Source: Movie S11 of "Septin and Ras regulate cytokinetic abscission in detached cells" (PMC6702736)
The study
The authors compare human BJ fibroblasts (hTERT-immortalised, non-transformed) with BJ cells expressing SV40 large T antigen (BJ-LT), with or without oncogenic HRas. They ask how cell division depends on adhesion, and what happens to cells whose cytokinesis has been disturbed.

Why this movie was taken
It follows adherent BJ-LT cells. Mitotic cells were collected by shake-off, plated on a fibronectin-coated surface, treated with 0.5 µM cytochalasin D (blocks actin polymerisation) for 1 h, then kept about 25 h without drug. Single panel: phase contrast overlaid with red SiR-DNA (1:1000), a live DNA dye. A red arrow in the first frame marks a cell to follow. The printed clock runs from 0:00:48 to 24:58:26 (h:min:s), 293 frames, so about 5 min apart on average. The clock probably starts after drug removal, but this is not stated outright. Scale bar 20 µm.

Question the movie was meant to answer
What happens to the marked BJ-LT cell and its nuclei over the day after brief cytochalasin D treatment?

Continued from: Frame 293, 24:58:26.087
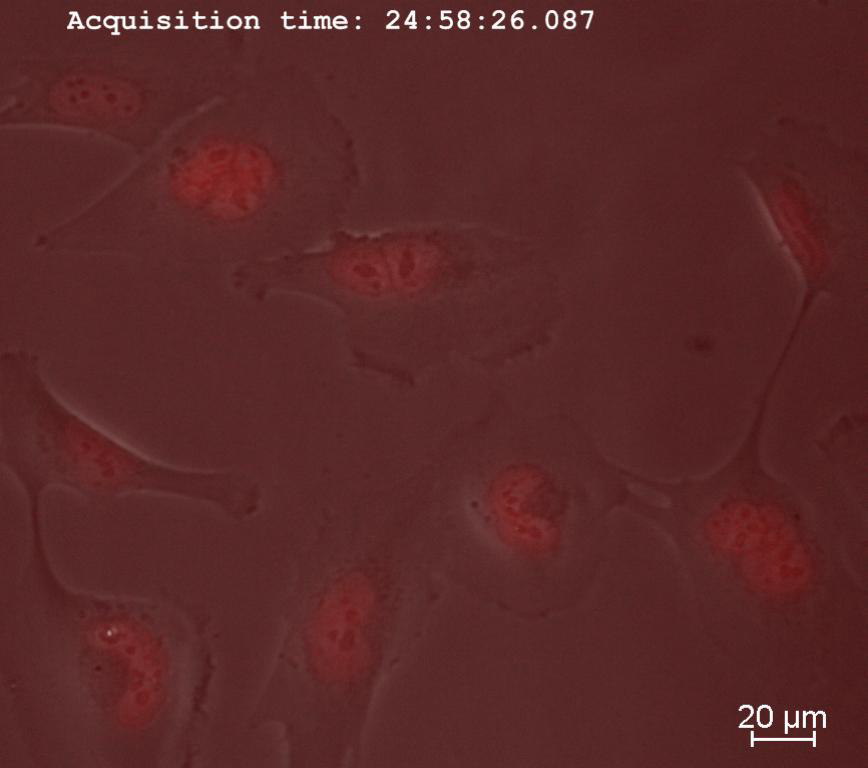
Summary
Fibroblasts divide by coupling a microtubule spindle, which separates chromosomes, to an actomyosin ring, which separates cytoplasm; cytochalasin D can disable the ring alone. Here actin probably recovered early: by 3:05 the marked cell was crawling behind a leading lamella, with SiR-DNA showing two chromatin patches. By 11:13 these were clearly two nuclei, held together in one migrating interphase cell until about 16:20. At 16:28 both chromosome sets had condensed into one cluster, and by 16:43 they formed one plate in a rounding cell. Large T probably helped by disabling p53 and pRb. The plate lasted until 17:43; by 17:48 the chromosomes had split two ways, and a working furrow was deep by 17:58. Both daughters were spreading by 18:13 and had nucleoli by about 18:38. They crawled apart on a thin strand with a midbody-like knob, which broke beside one daughter at about 22:03 and was drawn to the other. At 24:58 they were separate interphase cells, each with apparently one nucleus.

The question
The marked binucleate cell did not separate its two nuclei by late cytokinesis. It kept them in one cytoplasm through interphase, merged their chromosomes on one metaphase plate, and divided into two apparently mononucleate daughters. The movie answers this clearly for one cell. Two nuclei are best seen at 11:13 and 14:28, the single plate from 16:43 to 17:43, two separated chromosome masses at 17:48, two furrowed daughters at 17:58, and their mononucleate state from about 18:38 to 24:58. The cause is only partly shown: the failed cytokinesis precedes the movie. For BJ cells without large T, the authors report that two marked binucleate cells did not reach mitosis after the same treatment (Movie S10), and p53-null mouse fibroblasts escape the arrest that follows failed division (PMC554097). But low-dose cytochalasin on fibronectin has also let normal cells cycle (cited in PMC554097), so large T need not be the whole reason. Doubled DNA is likely: each daughter carries about twice the SiR-DNA signal of a dividing neighbour's daughters.

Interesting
1. The marked cell took about 80 min from chromosome clustering to anaphase; a neighbour took about 25 min from rounding (20:38–21:03). Its plate alone lasted about 60 min. Doubled chromosomes may satisfy the spindle checkpoint slowly, or extra centrosomes may need clustering. Timing: sure; cause: low confidence, two cells. Test: image labelled centrosomes and kinetochores in many cells, with and without checkpoint (Mps1) inhibition.

2. The marked cell's daughters kept a visible link for about four hours after furrowing; the neighbour's lost theirs within about 70 min. An untreated BJ-LT pair in the same study (Movie S1) kept its strand for about three hours, and about 90% of adherent BJ cells finish within 2–3 h (PMC5058720). So the marked pair is at most somewhat slow, and the neighbour's link may have been cut or torn unusually early. Low confidence. Test: live tubulin and CHMP4B with chromatin-bridge markers in many pairs.

3. The daughters' nuclei differed in shape at 20:13 and were curved at 24:58, one around a probable centrosome zone, yet their SiR-DNA totals agree to within about 15%. Flattening or extra centrosomes explain the shapes better than grossly unequal segregation, but loss of single chromosomes would not show. Shape: fairly sure; cause: low confidence. Test: chromosome FISH, DNA quantification and centrin staining of tracked sisters.

